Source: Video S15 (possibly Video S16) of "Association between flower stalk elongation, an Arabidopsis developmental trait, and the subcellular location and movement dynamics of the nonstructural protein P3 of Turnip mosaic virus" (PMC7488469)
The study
The authors compare the P3 proteins of two virus strains, UK 1 and JPN 1, which affect Arabidopsis development differently. They express fluorescently tagged P3 transiently in Nicotiana benthamiana leaves by agroinfiltration and follow where it goes and how it moves by confocal microscopy.

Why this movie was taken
It belongs to the experiments in which P3 is expressed together with 6K2, another viral membrane protein, from the same strain. Judging from file order, the strain here is JPN 1, but no label confirms this. Live leaf epidermal cells, about 1 day after infiltration. Green: P3-GFP. Red: 6K2 fused to cherry fluorescent protein (6K2-ChFP). Purple: chlorophyll autofluorescence, marking chloroplasts. Left panel: fluorescence overlay on black. Right panel: apparently the same field and overlay combined with a transmitted-light image. Scale bar 10 µm. No clock is printed and the frame interval is not known.

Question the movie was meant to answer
How are P3, 6K2 and chloroplasts distributed in the cell, and how does each move relative to the others?

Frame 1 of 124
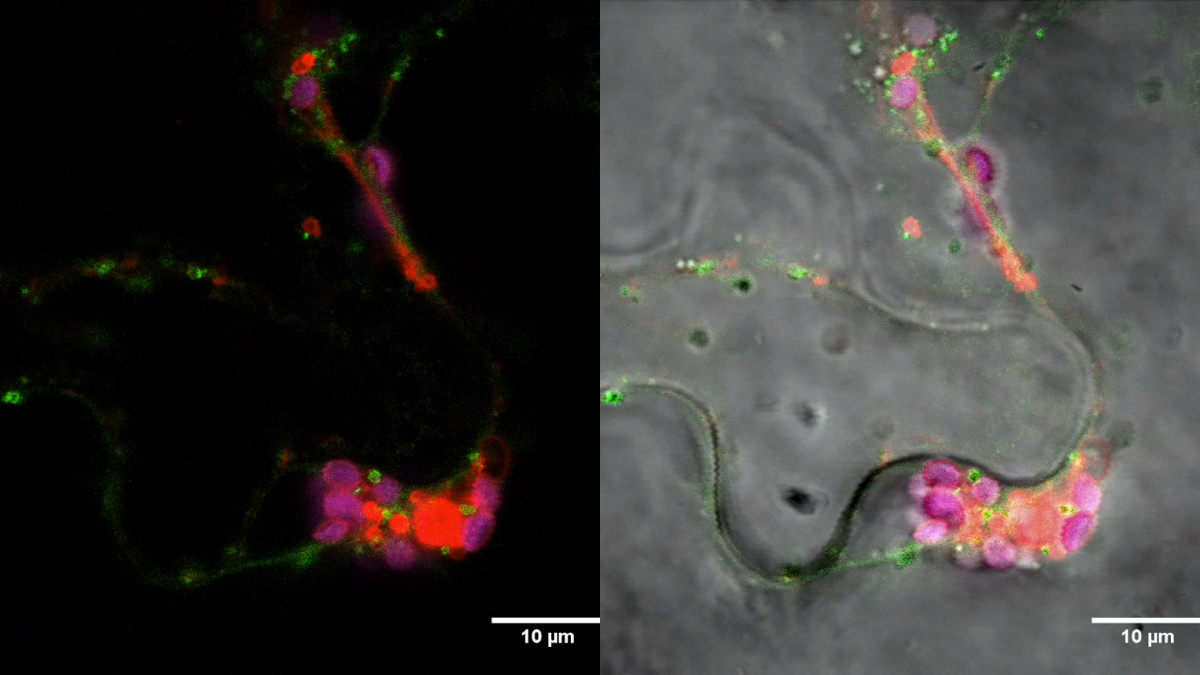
These are leaf epidermal pavement cells, where a large vacuole presses the cytoplasm into a thin layer along the lobed walls and into narrow strands. In healthy plant cells, myosin motors on actin filaments drive streaming through this layer, carrying organelles and dragging the ER along. The leaf is not necessarily infected: agroinfiltration supplies just two viral membrane proteins. In other work, 6K2 alone forms ER-derived vesicles that bridge and aggregate chloroplasts, a process needing actin and myosin (PMC3656112), while potyviral P3 forms mobile inclusions of the early secretory pathway that travel on actin (cited in PMC3885808). The movie tests whether the two travel together or separately.

At the start, 6K2 is concentrated in a body about 5 µm across, with smaller globules beside it and chloroplasts packed around it. The body looks filled, but its signal is near the display's ceiling, so a dimmer core could be hidden. 6K2 also outlines several chloroplasts and forms hollow rings, consistent with membrane wrapping or vesicles. This may be a perinuclear cluster, but no nucleus is marked. Farther along the wall, 6K2 fills a long strand with a rounded end, next to other chloroplasts; a small 6K2 ring lies apart from it with a P3 spot against its side. P3 sits mainly in small granular bodies along the cortical cytoplasm and between the 6K2 globules, with faint signal in thin strands, probably ER. The proteins are therefore neighbours with little overlap; one frame cannot show whether they move together.

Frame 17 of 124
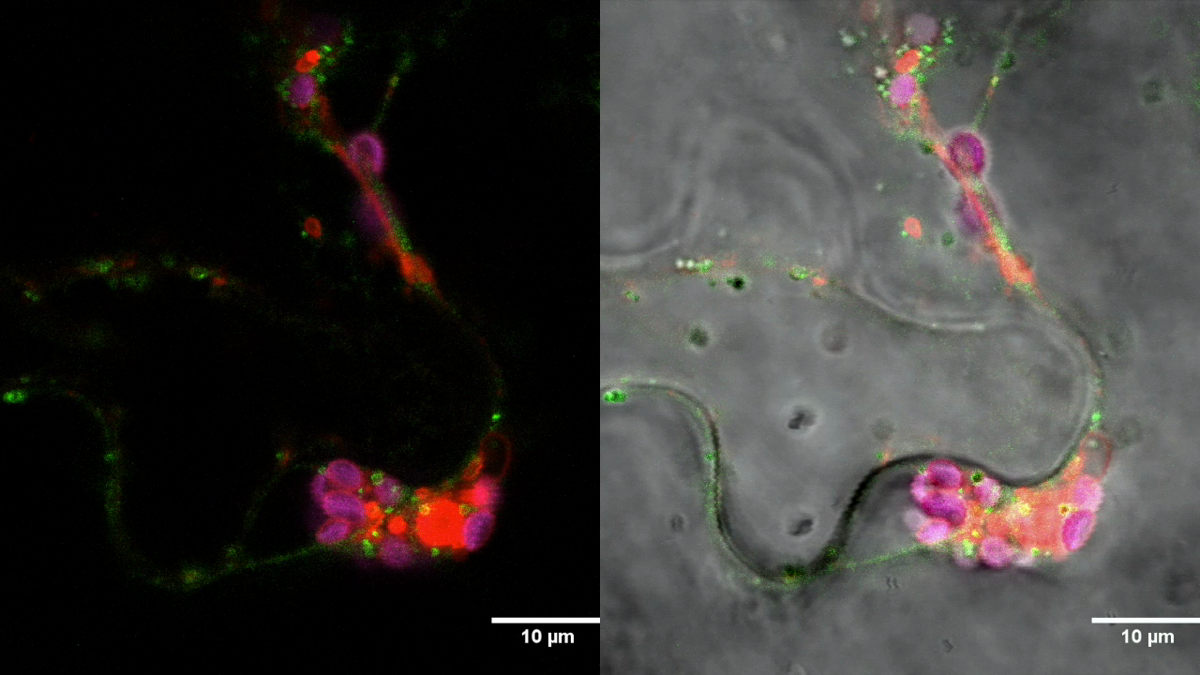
The two viral proteins behave differently here: 6K2's largest structures hold their place while some P3 bodies shift independently. The large 6K2 body and its ring of chloroplasts barely move, so this cluster is probably anchored or too bulky to be carried by streaming. P3 bodies among the globules rearrange, and one now overlaps the large body's edge, which may be stacking in depth rather than shared membrane. Several P3 bodies look like small rings about 1 µm across, which would fit Golgi stacks, though no Golgi marker is present.

Late in the interval a bright P3 body appears in the thin cortical cytoplasm just beyond the cluster, without matching 6K2. It may have left the cluster's neck, about 4-5 µm back, where an earlier P3 body is no longer evident, or entered the focal plane. Whether it pauses there cannot be told, because each scan is held for four or five frames and this position comes from a single scan.

The 6K2 strand is not rigid: its ringed tip becomes a compact swelling and draws back slightly, while the adjacent chloroplast shifts and turns. The small separate 6K2 ring keeps a P3 spot against its side, so not every P3 body moves freely.

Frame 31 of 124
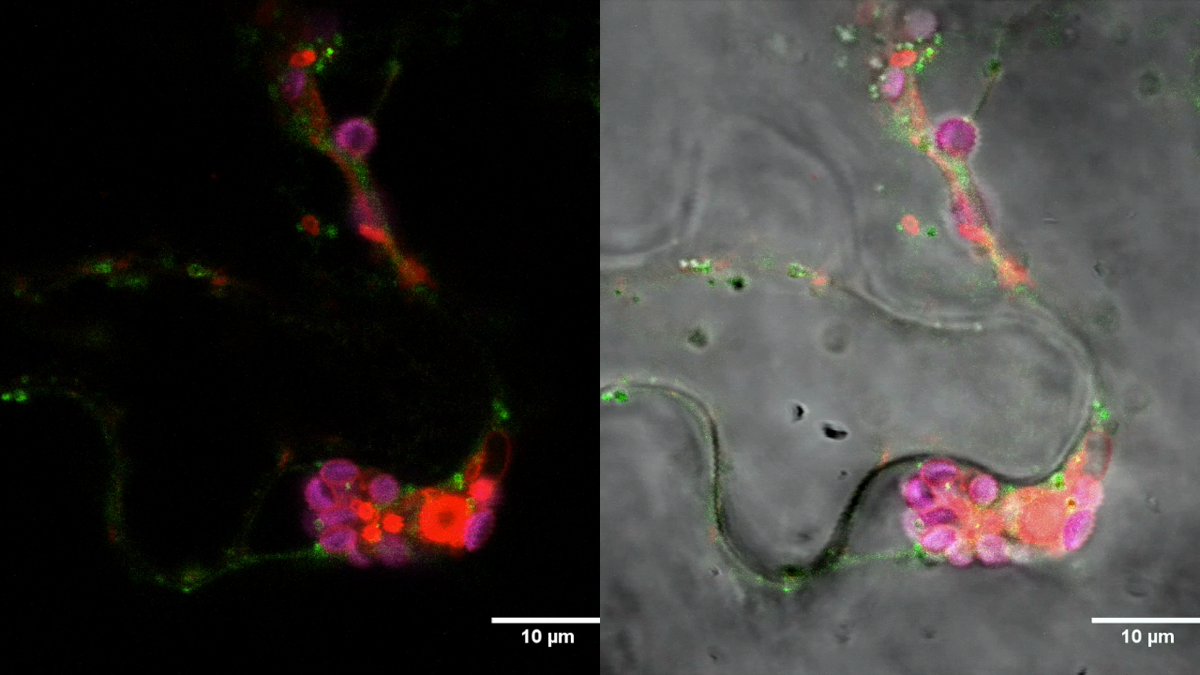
P3 bodies keep moving through a cluster that otherwise holds together, so the cytoplasm among the 6K2 globules is still open to traffic. Several P3 rings and granules shift along the cluster's wall-facing edge, and by the end one sits at its neck while those below the globules have largely gone from view. The P3 body beyond the neck creeps about 2 µm farther around the wall over three successive scans, then becomes a small group, probably as another granule arrives. Slow carriage on actin, or drift with the surrounding cytoplasm, would fit, although bodies can also change focal plane.

The globules and the large hollow 6K2 ring at the neck, which lacks chlorophyll, barely shift. The main 6K2 body begins to show a dimmer centre, so it may enclose a lumen or be tightly packed membrane that is denser at its edge.

The 6K2 strand is more dynamic. Its label spreads, then gathers into an elongated piece behind the tip swelling, while the faint thread toward the cluster fades. A neighbouring chloroplast moves about 2 µm away from the tip and appears rounder, probably by turning.

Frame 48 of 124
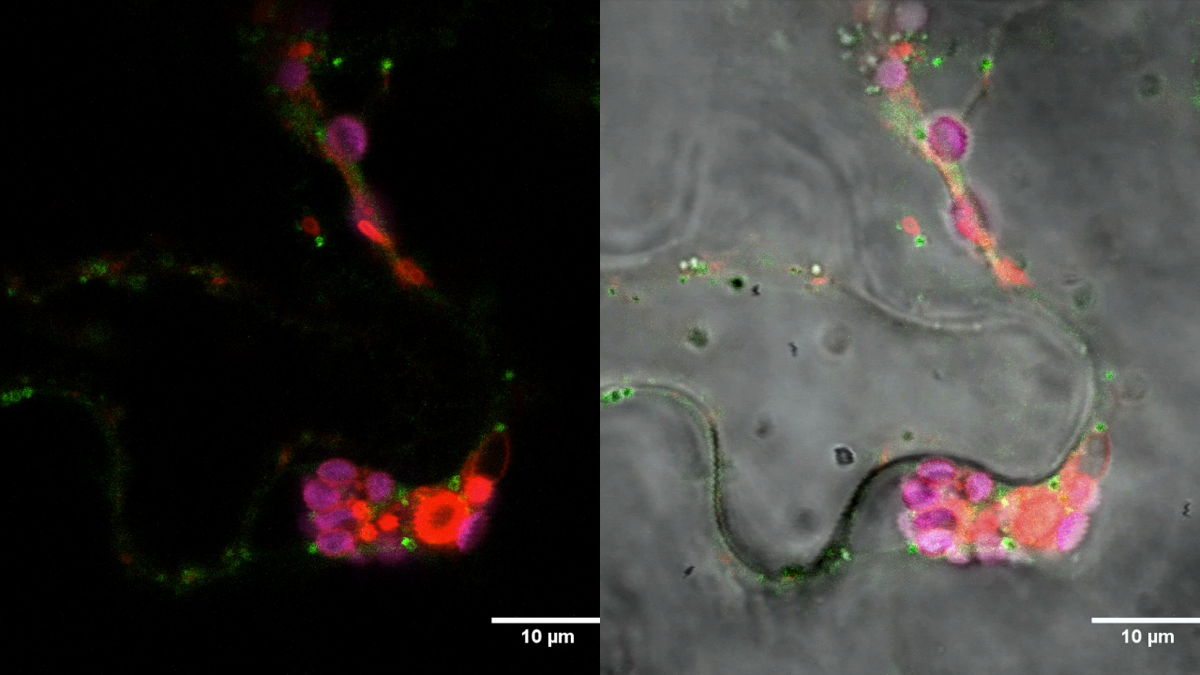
The P3 bodies beyond the neck now separate, showing that neighbouring P3 carriers move independently. One travels about 3-4 µm away from the cluster through the thin cortical cytoplasm, while the other slips back slightly and rests against the tip of the hollow 6K2 ring. The ring itself hardly moves, so P3 can leave without taking this 6K2 membrane along, probably on actin. Near the 6K2 strand, a P3 granule shifts around a stationary small 6K2 body yet stays beside it; contact is possible, but proximity does not prove it.

Inside the cluster, a bright P3 body appears below the gap between the globules and the main 6K2 body, either arriving or entering focus. The main body's dim centre now persists, favouring a lumen or 6K2-poor core. The elongated 6K2 piece becomes a brighter, compact rod as its tip swelling holds.

The P3-labelled strand between cluster and wall lobe fades late, probably thinning or leaving focus; the cluster stays put without it in view.

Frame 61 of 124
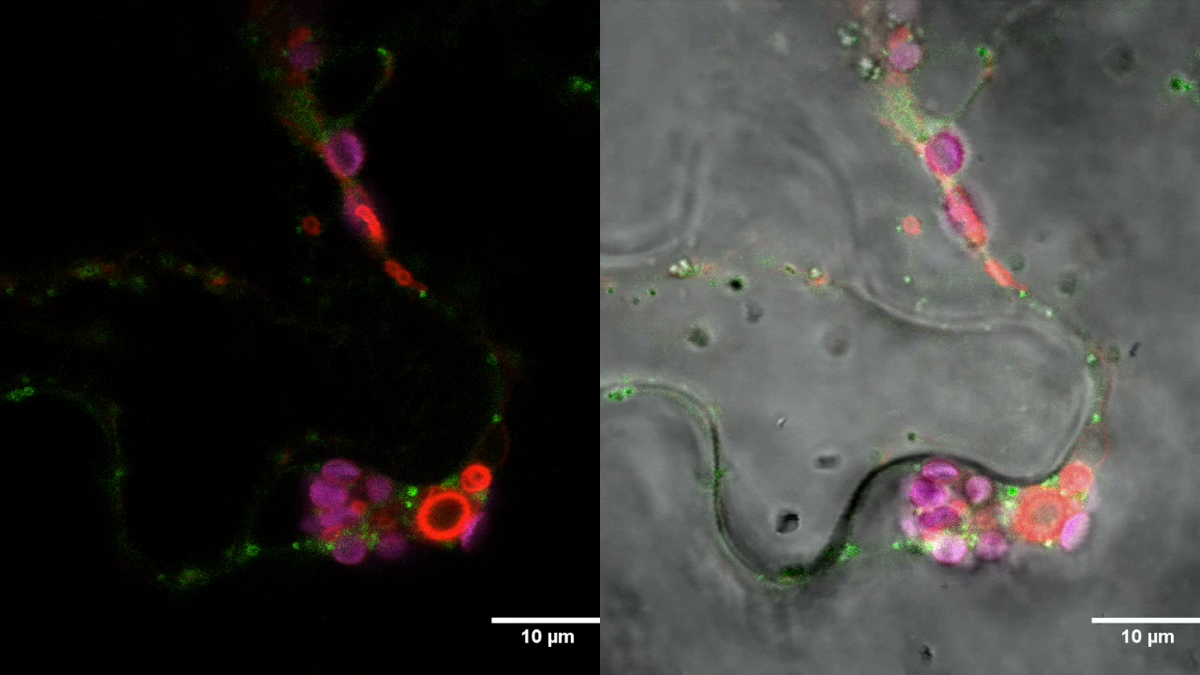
P3 carriers now cover long distances while the 6K2 membranes stay put. Taking the successive positions as one body, which is the simplest reading, the P3 body that left the cluster continues about 10 µm along the thin cortical cytoplasm around the lobe, to the tip of the 6K2 strand, in jumps of up to 4 µm between scans. No 6K2 travels with it, and the other P3 body remains at the hollow ring. Such directed travel fits myosin on actin better than diffusion. The P3 granule beside the isolated 6K2 body separates by roughly 4 µm and dims, so that contact was not lasting. A smaller P3 spot on the same body's other side, in place since the start, does not leave, so some P3-6K2 pairs persist.

The main 6K2 body now shows a sharp rim around a dim interior, its neighbour becomes a ring, and the strand's tip swelling resolves into a short chain of small rings. The main body stays about 5 µm wide and the smaller globules fade, so a focal shift probably exposed existing hollow structures rather than swelling. The "compact swelling" was therefore probably several vesicles. A faint 6K2 thread also comes into view from the neck ring toward the lobe, beside the path P3 uses.

The P3-labelled strand below the cluster is visible again, carrying several P3 bodies, which favours a change of focus over its earlier loss.

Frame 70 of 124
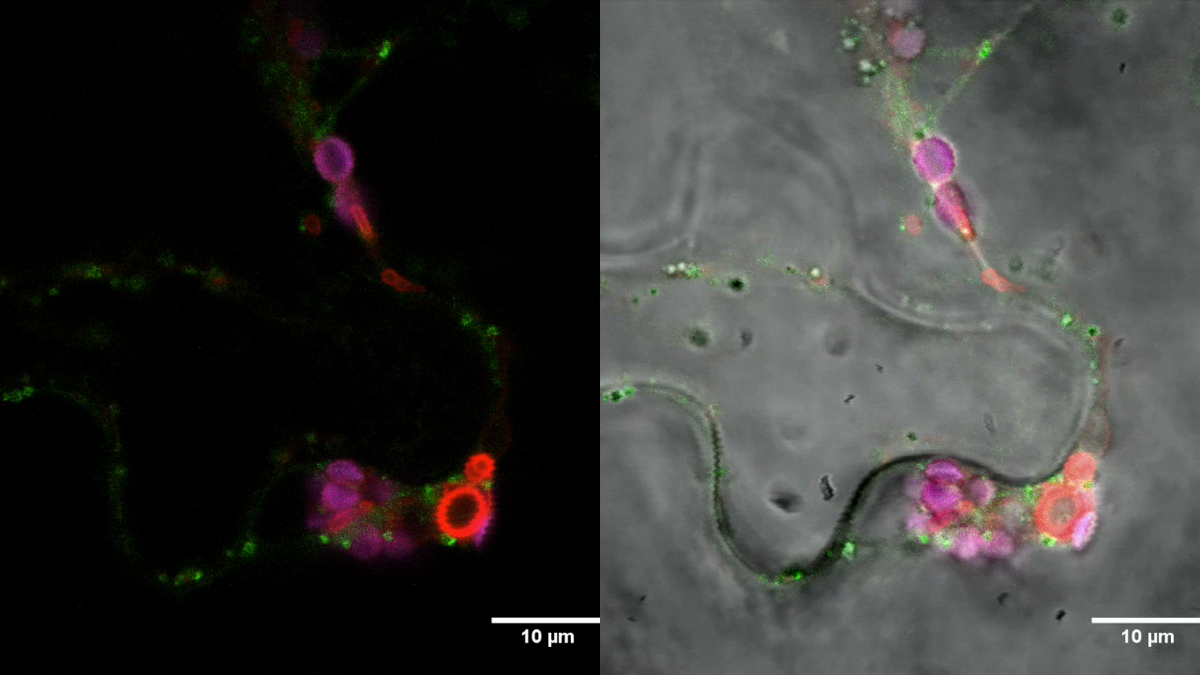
The large 6K2 compartments now move too, so they are not firmly anchored. The main ring shifts about 1.5-2 µm in two steps, away from the central chloroplast pile and toward the neck, while the cell wall stays in place. The smaller ring touching it and the dim hollow ring at the neck shift about 1 µm the same way. They may be linked, or pushed by the same cytoplasmic flow.

P3 traffic differs. The body beside the hollow ring disappears from there, and P3 ring-like bodies gather partway round the lobe, next to a faint 6K2 thread that runs from the neck to the lobe but not on it. Another P3 body appears between the strand's terminal rings and its chloroplast-associated rod, perhaps having passed the rings, and is gone from there in the next scan.

The strand's rod and terminal rings draw apart but stay joined by a thin thread, suggesting deformable, continuous membrane. The small isolated 6K2 ring dims abruptly without moving and keeps its P3 spot, so part of the fading of 6K2 in this interval is probably a change of depth rather than loss of membrane.

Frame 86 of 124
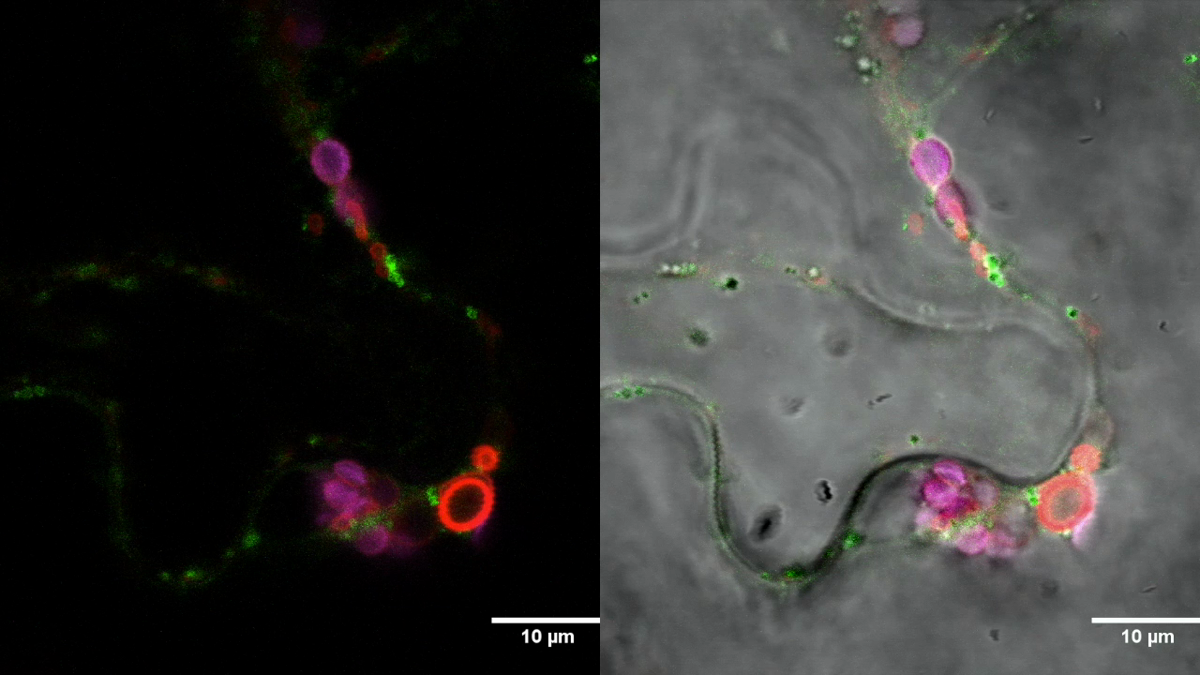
The 6K2 strand shortens again, and P3 now gathers against its tip. The terminal rings, which had been drawing apart from the chloroplast-associated rod, move about 2-3 µm back toward it and resolve into two touching rings. This reversal supports a deformable membrane link under changing tension, perhaps from streaming or actin, but not steady outward growth.

A diffuse P3 patch first appears between the lobe and the strand. A bright, elongated group of P3 bodies then sits beside the terminal rings and stays with them as they retract. It has probably come along the cortical cytoplasm, though entry into focus is possible. P3 abuts the 6K2 rings without clearly filling their rims, so this is docking or crowding rather than proven merging. Another P3 body at the lobe creeps the same way, with a faint 6K2 patch trailing close behind.

In the cluster, P3 collects between the main 6K2 ring and the chloroplasts. Where 6K2 globules lay earlier, 6K2 now only thinly outlines a rounded compartment about 4-5 µm across with no sharp chlorophyll inside, possibly a vesicle or a pocket of vacuole bordered by ER. The chloroplast on the main ring's outer flank fades as well, so the section through the cluster has probably changed depth.

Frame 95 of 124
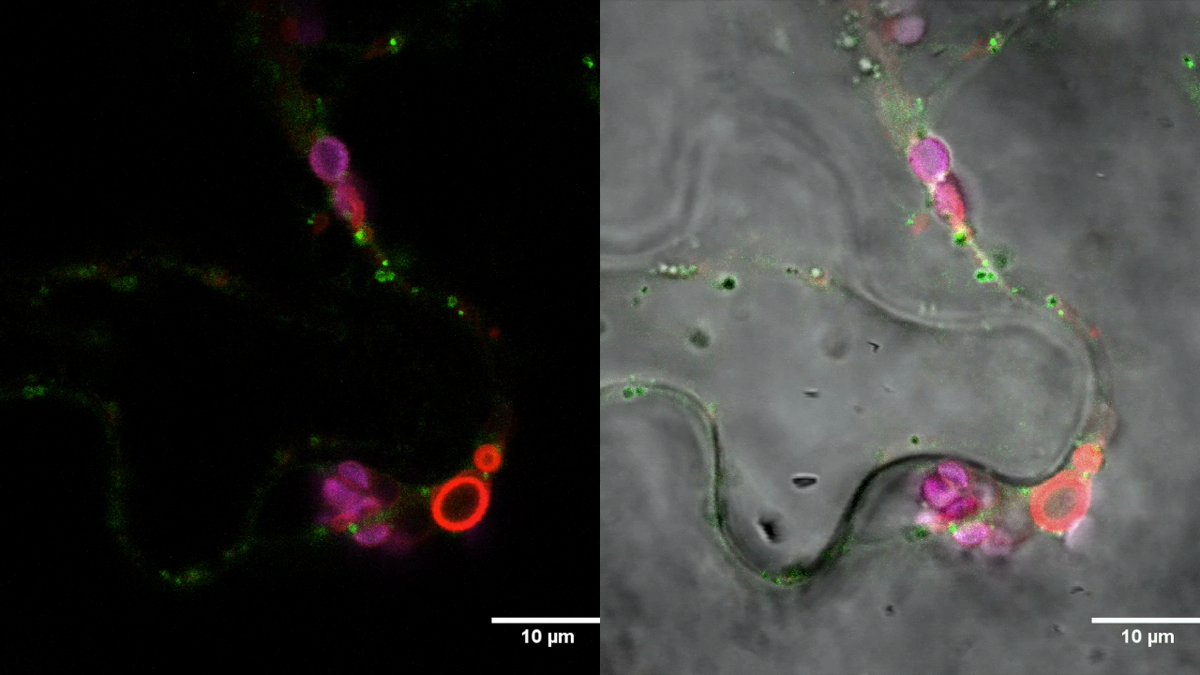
The 6K2 rings and most of the P3 bodies at the strand tip part company, so that contact was largely temporary. One 6K2 ring retracts about 2 µm to the chloroplast-associated rod, while most of the P3 cluster stays behind and resolves into touching ringlets about 1 µm or less across. This argues against P3 in general being fixed to the 6K2 tip, although one bright P3 body moves in with the ring and ends beside it. The thread left between them carries faint 6K2 and P3, so a shared membrane tether, perhaps ER, remains possible.

At the lobe, a P3 body advances another 2 µm or so toward the strand, while a small 6K2 spot stays behind; the earlier "trailing" was therefore not steady co-transport.

The P3 group beside the main 6K2 ring largely disperses or leaves focus, and a small P3 granule occupies the junction between the two rings. The main ring keeps its oval outline, with a lumen about 4 by 3 µm, and stays beside its neighbour. The last images repeat, so their stillness reveals nothing about pausing.

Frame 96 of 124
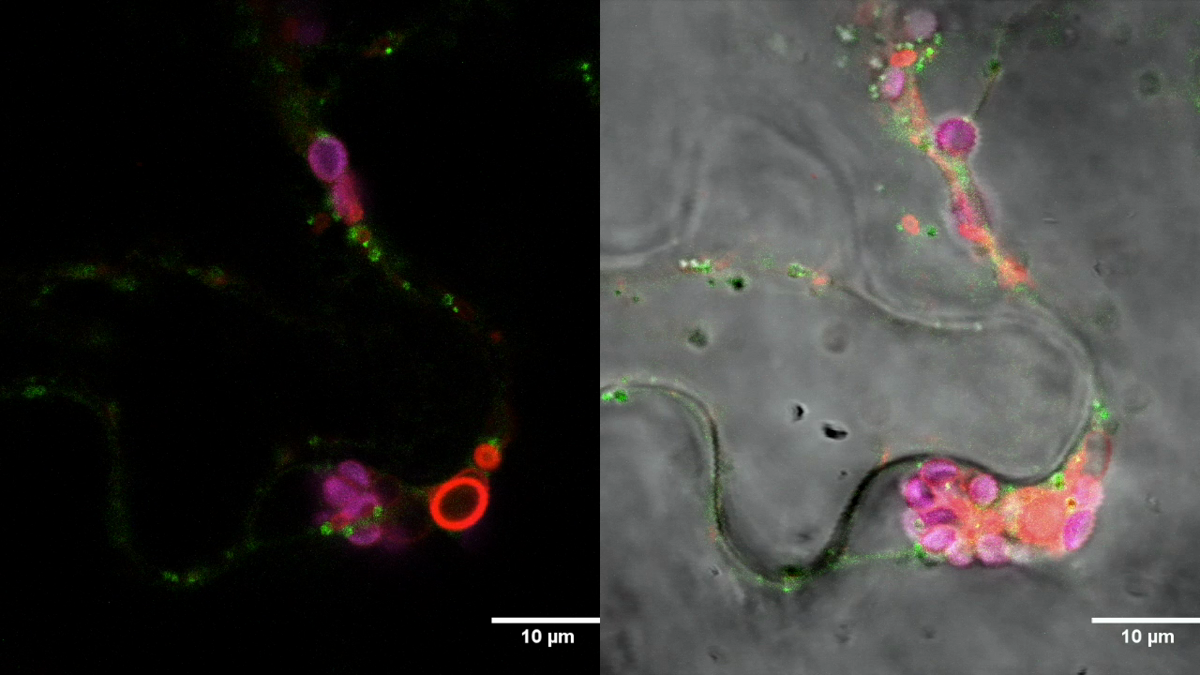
P3 bodies make another small shift while the large 6K2 membranes hold still. In the fluorescence panel, the P3 ringlets left behind at the strand now lie about 1-2 µm closer to the chloroplast-associated 6K2 rod, strung along the thread. Their separation from 6K2 was therefore not a lasting departure, and shared movement along one tether or actin track is plausible. The P3 body nearer the lobe creeps the same way by under 1 µm. Several P3 granules also appear among the lower chloroplasts of the cluster, either arriving or entering focus, while the two touching 6K2 rings barely move.

The cell did not suddenly refill its cluster. The transmitted-light panel alone switches to a full 6K2 body, packed chloroplasts and a long 6K2 strand, and this image is the scan already shown at frames 31-35, inserted out of order. The two panels therefore show different times here, and their P3 and 6K2 positions should not be compared.

